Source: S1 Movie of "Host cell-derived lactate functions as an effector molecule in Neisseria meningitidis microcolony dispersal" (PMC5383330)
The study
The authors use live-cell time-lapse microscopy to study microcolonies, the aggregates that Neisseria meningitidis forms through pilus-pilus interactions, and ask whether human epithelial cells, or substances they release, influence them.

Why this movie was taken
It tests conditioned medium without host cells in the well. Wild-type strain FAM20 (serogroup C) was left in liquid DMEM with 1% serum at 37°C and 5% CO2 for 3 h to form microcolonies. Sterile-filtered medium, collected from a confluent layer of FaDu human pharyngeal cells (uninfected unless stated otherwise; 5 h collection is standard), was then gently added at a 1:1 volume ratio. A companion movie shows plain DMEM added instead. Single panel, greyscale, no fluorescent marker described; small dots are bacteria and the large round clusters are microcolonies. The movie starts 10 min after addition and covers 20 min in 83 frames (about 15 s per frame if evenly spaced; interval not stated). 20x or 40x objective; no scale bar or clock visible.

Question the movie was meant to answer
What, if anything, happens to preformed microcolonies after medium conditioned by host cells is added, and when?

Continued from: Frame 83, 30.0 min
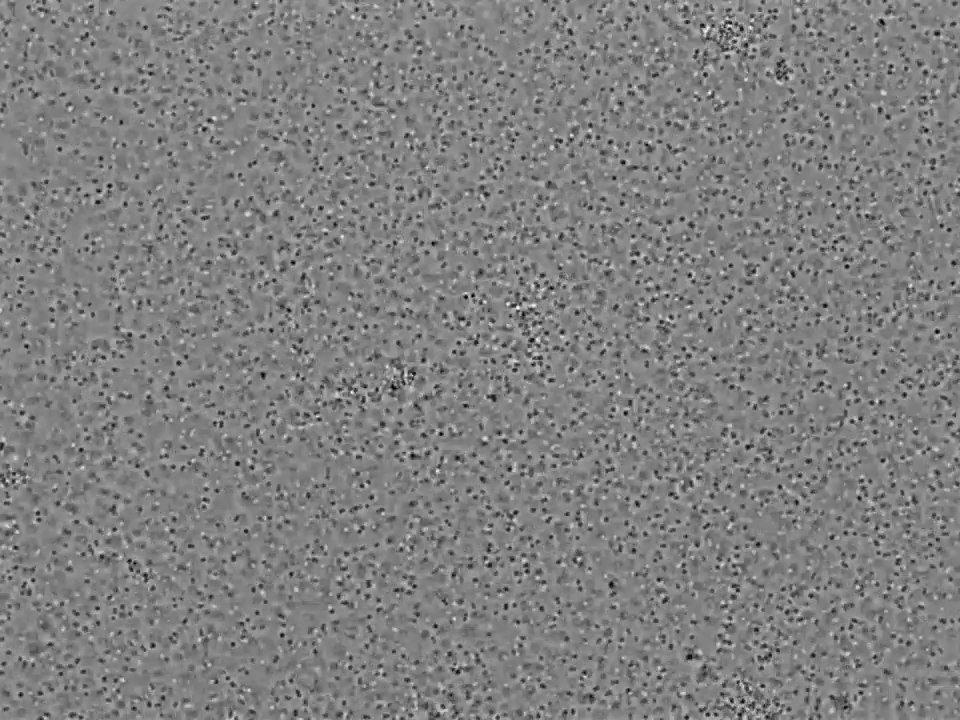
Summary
Meningococci held together as round microcolonies, which other work attributes to type IV pili that bind neighbouring cells' pili while extending and retracting. From 10 to about 14 min after addition, the large aggregates drifted but kept crowded cores, and their rims fluctuated reversibly. From about 14 to 15 min, and unmistakably by 16.6 min, fringes of separated cells widened around the large aggregates. By 19.3 min their cores were shrinking, and by 21.5 min only crowded remnants lay within broad clouds of single cells and pairs. The number of separate cells that could be made out more than doubled and levelled off at about 22 min. Afterwards cells mainly mixed through the medium, leaving a few small knots at 30 min. Loss from the outside in suggests that surface cells, with fewer partners, lost pilus bonds faster than they re-formed them. Brownian motion and weak flow probably spread the freed cells. Pili were not visible, so changed retraction, reduced piliation and reduced pilus adhesiveness remain possible. In later work with this strain, lactate alone triggered dispersal that required PilT-driven retraction and protein synthesis, without changes in pilus gene transcripts [PMC8445170].

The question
Preformed microcolonies disperse after FaDu-conditioned medium is added. They are cohesive at 10.0 and 12.4 min, begin to fray at about 14 to 15 min, are clearly dispersing at 19.3 and 21.5 min, and are mostly single cells and pairs by 30.0 min. Release is largely complete by about 22 min. The first 10 min were not recorded. In the plain DMEM movie, microcolonies stay dense throughout the same 20 min, and some meet, fuse and round up again, so pipetting, dilution and fresh medium do not cause dispersal. Host cells in the well are not required. Something about the conditioned medium is therefore responsible, but these two movies, each one field, cannot separate a released substance from nutrient depletion or pH change. Lactate is a candidate from other work [PMC8445170].

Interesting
1. Size did not simply set the order. Large aggregates frayed visibly first, medium-sized ones gained loose cells within about two minutes, and a tiny cluster held until about 23 min, contrary to my expectation that small ones would loosen first. A shared trigger with local differences in pilus number or cell state could explain this. Moderately sure; flow and focus complicate comparison. Tracking many clusters in three dimensions, with labelled pili, would test it.

2. Freed cells became crowded but built no new large microcolony, whereas in plain DMEM touching aggregates fused within about a minute. Dispersed cells have probably lost adhesiveness. Fairly sure of the observation, less of the cause. In lactate-treated cultures of this strain, cells lacking the pilin-modifying enzyme PptB dispersed but then re-aggregated [PMC8445170]. Washing freed cells into fresh medium and comparing re-aggregation with mechanically dispersed cells would test this.

3. A few knots persisted to 30 min, and a loose clump beside the largest aggregate's remnant drew together by about 28.5 min. Some cells may respond late or keep more adhesive pili. Pilin sequence variation is an unlikely cause, because FAM20 makes class II pilin, which lacks it [PMC4569582]; differences in pilus number or pilin modification are better candidates. This is tentative. Longer imaging, then recovering remnant cells, regrowing and re-exposing them, and comparing their piliation would separate delay from a stable difference.

